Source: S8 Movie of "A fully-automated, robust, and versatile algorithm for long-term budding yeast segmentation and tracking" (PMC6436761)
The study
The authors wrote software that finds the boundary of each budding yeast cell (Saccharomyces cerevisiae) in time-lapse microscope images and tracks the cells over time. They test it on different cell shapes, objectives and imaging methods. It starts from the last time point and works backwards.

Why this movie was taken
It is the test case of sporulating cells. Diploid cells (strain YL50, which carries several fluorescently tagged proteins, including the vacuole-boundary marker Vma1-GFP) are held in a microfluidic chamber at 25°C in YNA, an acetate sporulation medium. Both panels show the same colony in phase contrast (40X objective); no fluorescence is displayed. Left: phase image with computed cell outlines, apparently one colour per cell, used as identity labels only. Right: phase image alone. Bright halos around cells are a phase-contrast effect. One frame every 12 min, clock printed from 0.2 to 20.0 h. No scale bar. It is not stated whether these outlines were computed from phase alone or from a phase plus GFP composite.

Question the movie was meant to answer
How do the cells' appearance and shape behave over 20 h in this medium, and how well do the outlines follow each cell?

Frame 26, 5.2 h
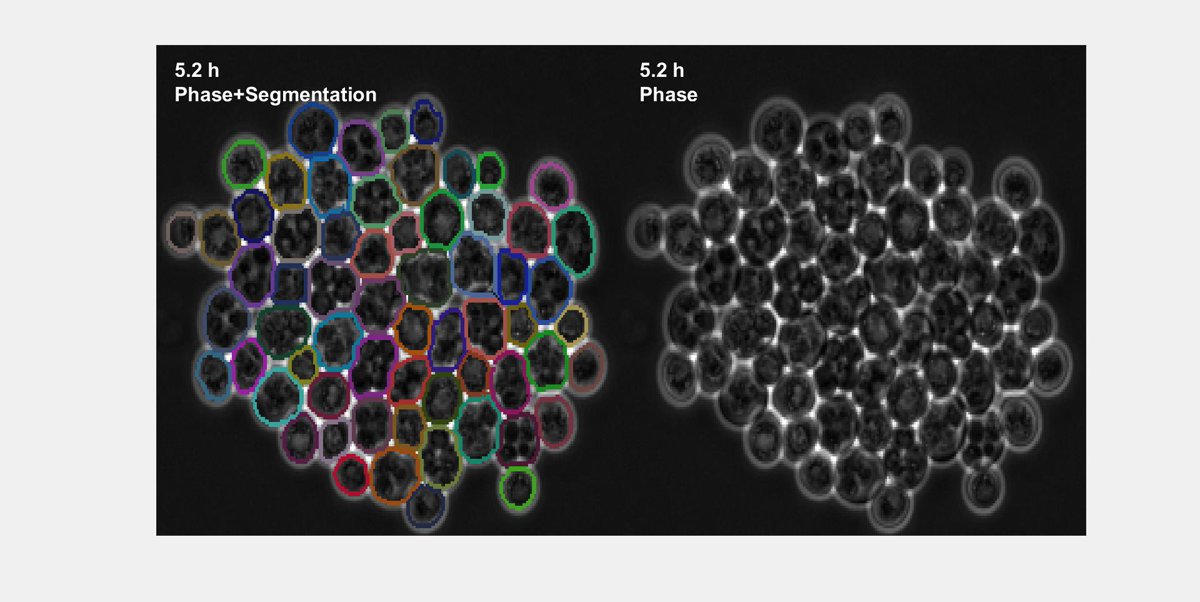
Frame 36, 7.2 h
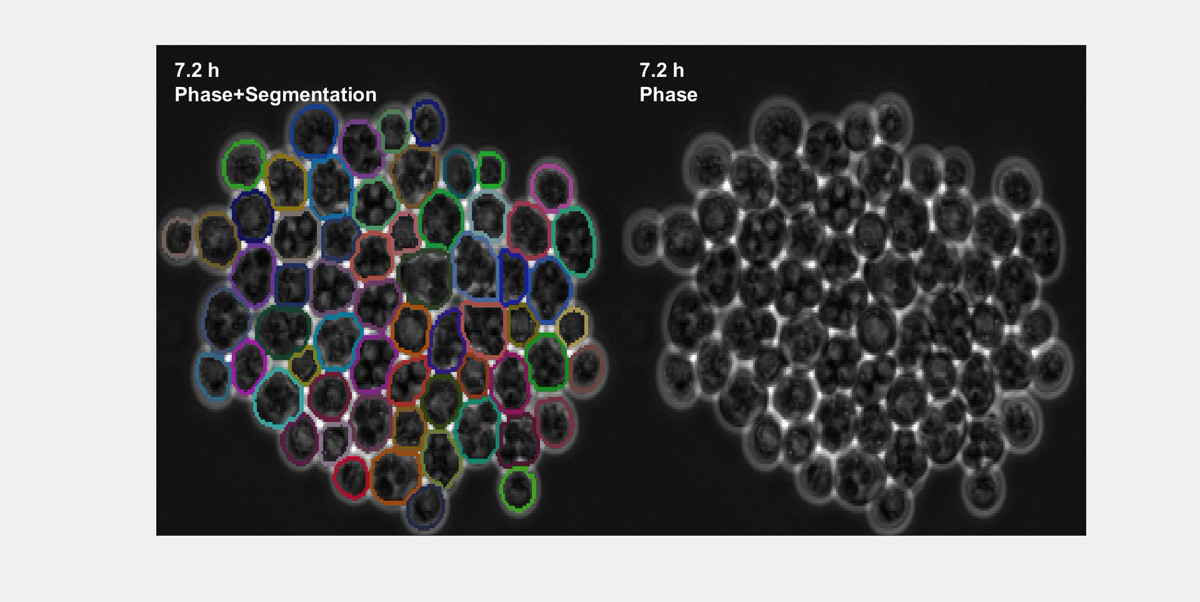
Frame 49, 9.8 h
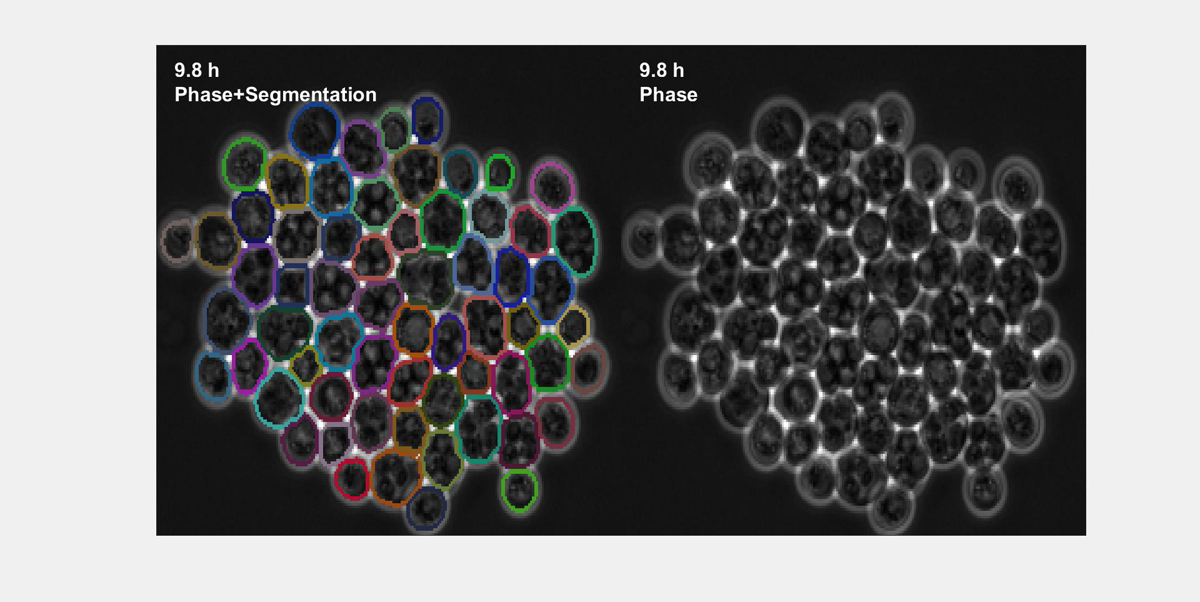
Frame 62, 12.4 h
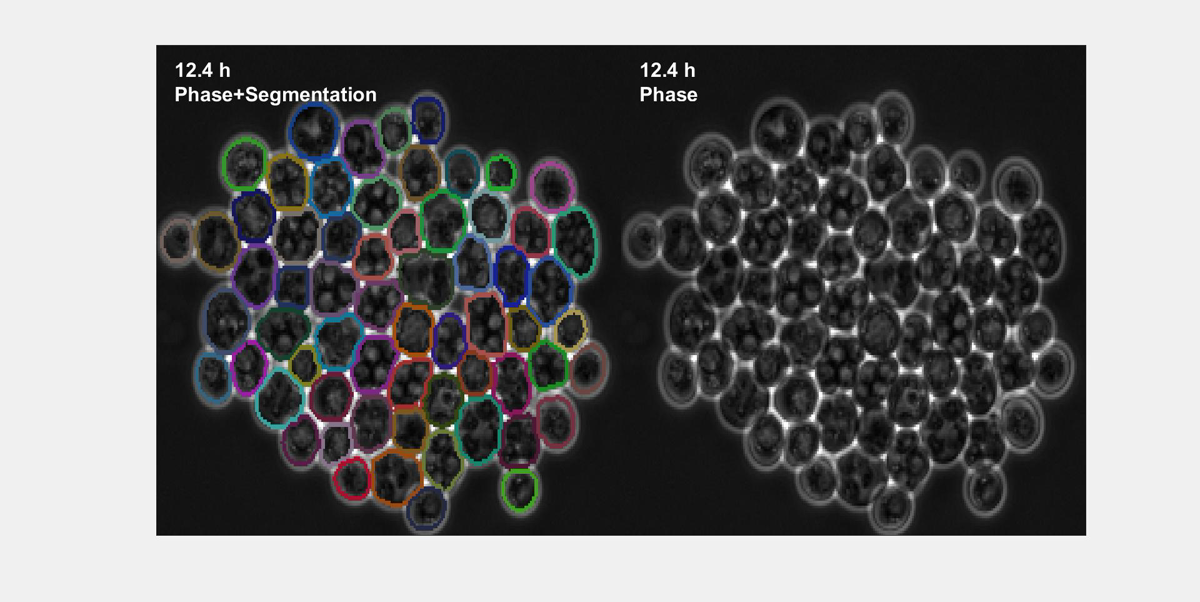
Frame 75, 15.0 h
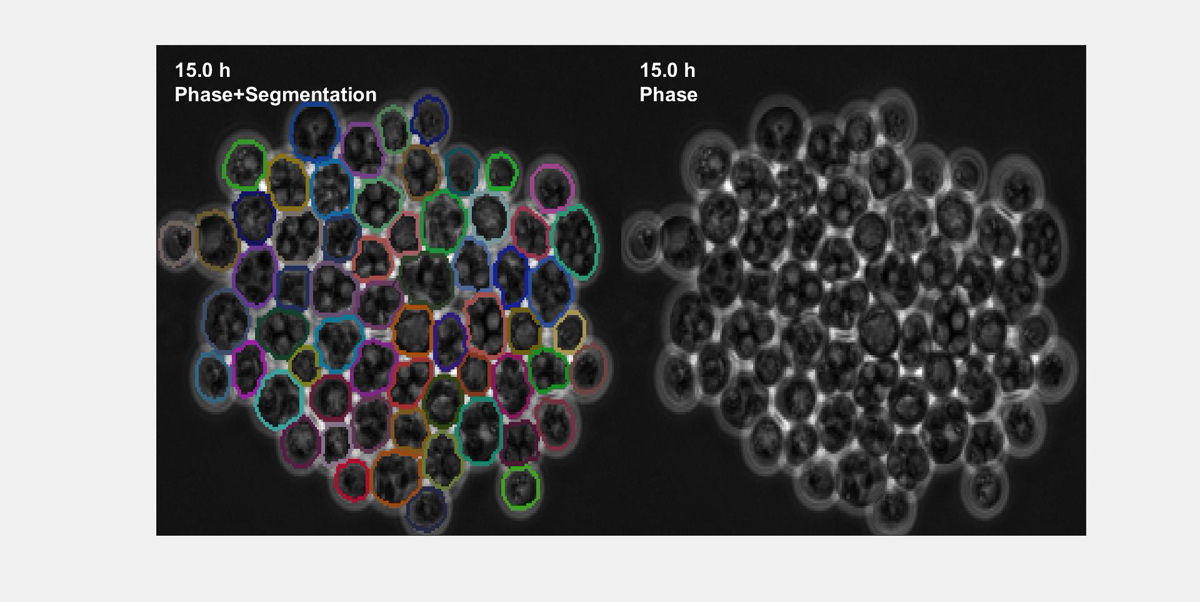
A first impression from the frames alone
One probable ascus shows pale bodies for about ten hours before it compacts, suggesting two separable maturation steps. Seen: this cell has pale rounded bodies by about 5.8-7 h, with hints from about 3.4 h, and keeps them in nearly the same layout. At 17.0 h the same bodies become brighter and fill a squarer cell, separated by thin dark lines, and stay so to 20 h. In the other clear cases the interior changes from dark discs to pale bodies at the moment of contraction. Here the pale state comes long before compaction. Established: vacuole rupture late in sporulation compacts the ascus. Inference: a first event, such as spore-wall build-up or a change in cytoplasm density, may alter contrast, and a later one, such as final loss of mother-cell cytoplasm or membrane, may compact the cell. Alternatively the early pale bodies are vacuole lobes in the gaps between spores.

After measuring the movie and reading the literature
One yeast cell shows spores before tightening
In one sporulating yeast cell of 14 compared, pale spore-like bodies sit in nearly their final places for about ten hours before the cell abruptly shrinks around them; what the early bodies are was not tested.

The decisive test could not be run: Vma1-GFP before 17 h was recorded but is not published over time. The identity of the early bodies and the cause of the shrinkage are therefore inferences.

What is seen is this. One cell shows faint pale bodies from about 2.6-3.4 h, and three or four by 5 h. Its interior resembles its final pattern for about ten hours beforehand (r above 0.5 for 50 frames; weaker with smaller masks). At 17.0 h, in one frame, it shrinks 8% by two outlines and brightens, while six neighbours do not and the image does not shift. The event is real.

Two earlier statements did not survive checking. A rise in contrast between bodies and gap appears only if the points are chosen after the event; chosen earlier, it is flat or reversed, because the cell's contents move. What remains is that the bodies brighten within a cell that brightens overall. And the apparent second example, (838,258), shows a dark centre with a pale rim, not early bodies.

That leaves 1 of 14 compared cells with a long lead. In 8 of 14 the pattern before the event is absent or inverted; the other five are positive beforehand, but without a long-lasting set of clear bodies. The 14 were hand-picked from 63. The target is also unusual in other ways: its shrinkage is smaller than in most compared cells and its core brightening is the largest of the 63. One of its bodies dims before the event. These do not favour simple, steady maturation followed by an ordinary collapse.

The paper's Fig 8A includes this cell at what looks like 20 h. The brightest GFP lies between the bodies, so the final bodies are probably not the vacuole remnant. It says nothing direct about earlier hours, and other asci have faint GFP rings around pale bodies.

My reading is that spores were visible early in this cell and the usual collapse came late (about 60%). Vacuole lobes (20%) and a favourable orientation (15%) remain possible. That spores form first and that vacuole rupture later compacts the ascus is known. What is left as new is a ten-hour interval in one cell, which does not by itself show two separable steps. A GFP series of this cell from 3 to 17 h would decide it.

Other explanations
1. Early bodies are vacuole lobes or other material in the same places (20%). For: identity before 17 h is untested; GFP rings around pale bodies elsewhere; 8 of 14 cells show pale material between dark discs beforehand. Against: layout is kept through the event; at about 20 h the GFP patch is between bodies.

2. Orientation or focal plane: this tetrad lies flat, so its spores show early (15%, may combine with the best explanation). For: visibility of bodies changes with focus. Against: pattern lasts 10 h through only brief focus dips, and does not explain the shrinkage.

3. Event is a focus, splice or outline artefact (<2%). Against: two outlines agree and six neighbours do not step.

4. Mechanical shift or pressure release, not a developmental event (3%). Against: no shift of neighbours.

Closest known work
Nearest: PMC10890087 (opened), a review stating that spore maturation includes rupture of the mother vacuole and compaction of the ascus. Same: formed spores, then compaction. Left as new: only the 10 h interval in one cell.

PMC6711709 (opened): vacuolar lysis follows gamete formation, timed against clearance of nuclear material; does not use phase appearance.

PMC12689440 (opened): microfluidic sporulation; calls asci mature when contracted with almost no space between visible spores. No lag in the passages read.

PMC5753156 (opened): spore wall dye-permeability matures over days. Different assay.

PMC2743993 (opened): spore-wall permeability; no compaction timing in passages read.

Eastwood 2012 and 2015 are cited in PMC6711709 but were not opened, and may report the lag.

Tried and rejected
Rejected on re-check: contrast step and gap darkening (sign changes with point choice); common final contrast across cells (same post-event choice of points); (838,258) as a second case (no discrete bodies). Other failures: smoothed-threshold area leaked and watershed switched between solutions; automatic body detection failed in two cells; area-drop ranking has false events. An automatic pattern-jump search ranks the target 13th of 63 and also flags the focus-recovery frame 70 in several cells, so the 14-cell set is hand-picked, not a census.

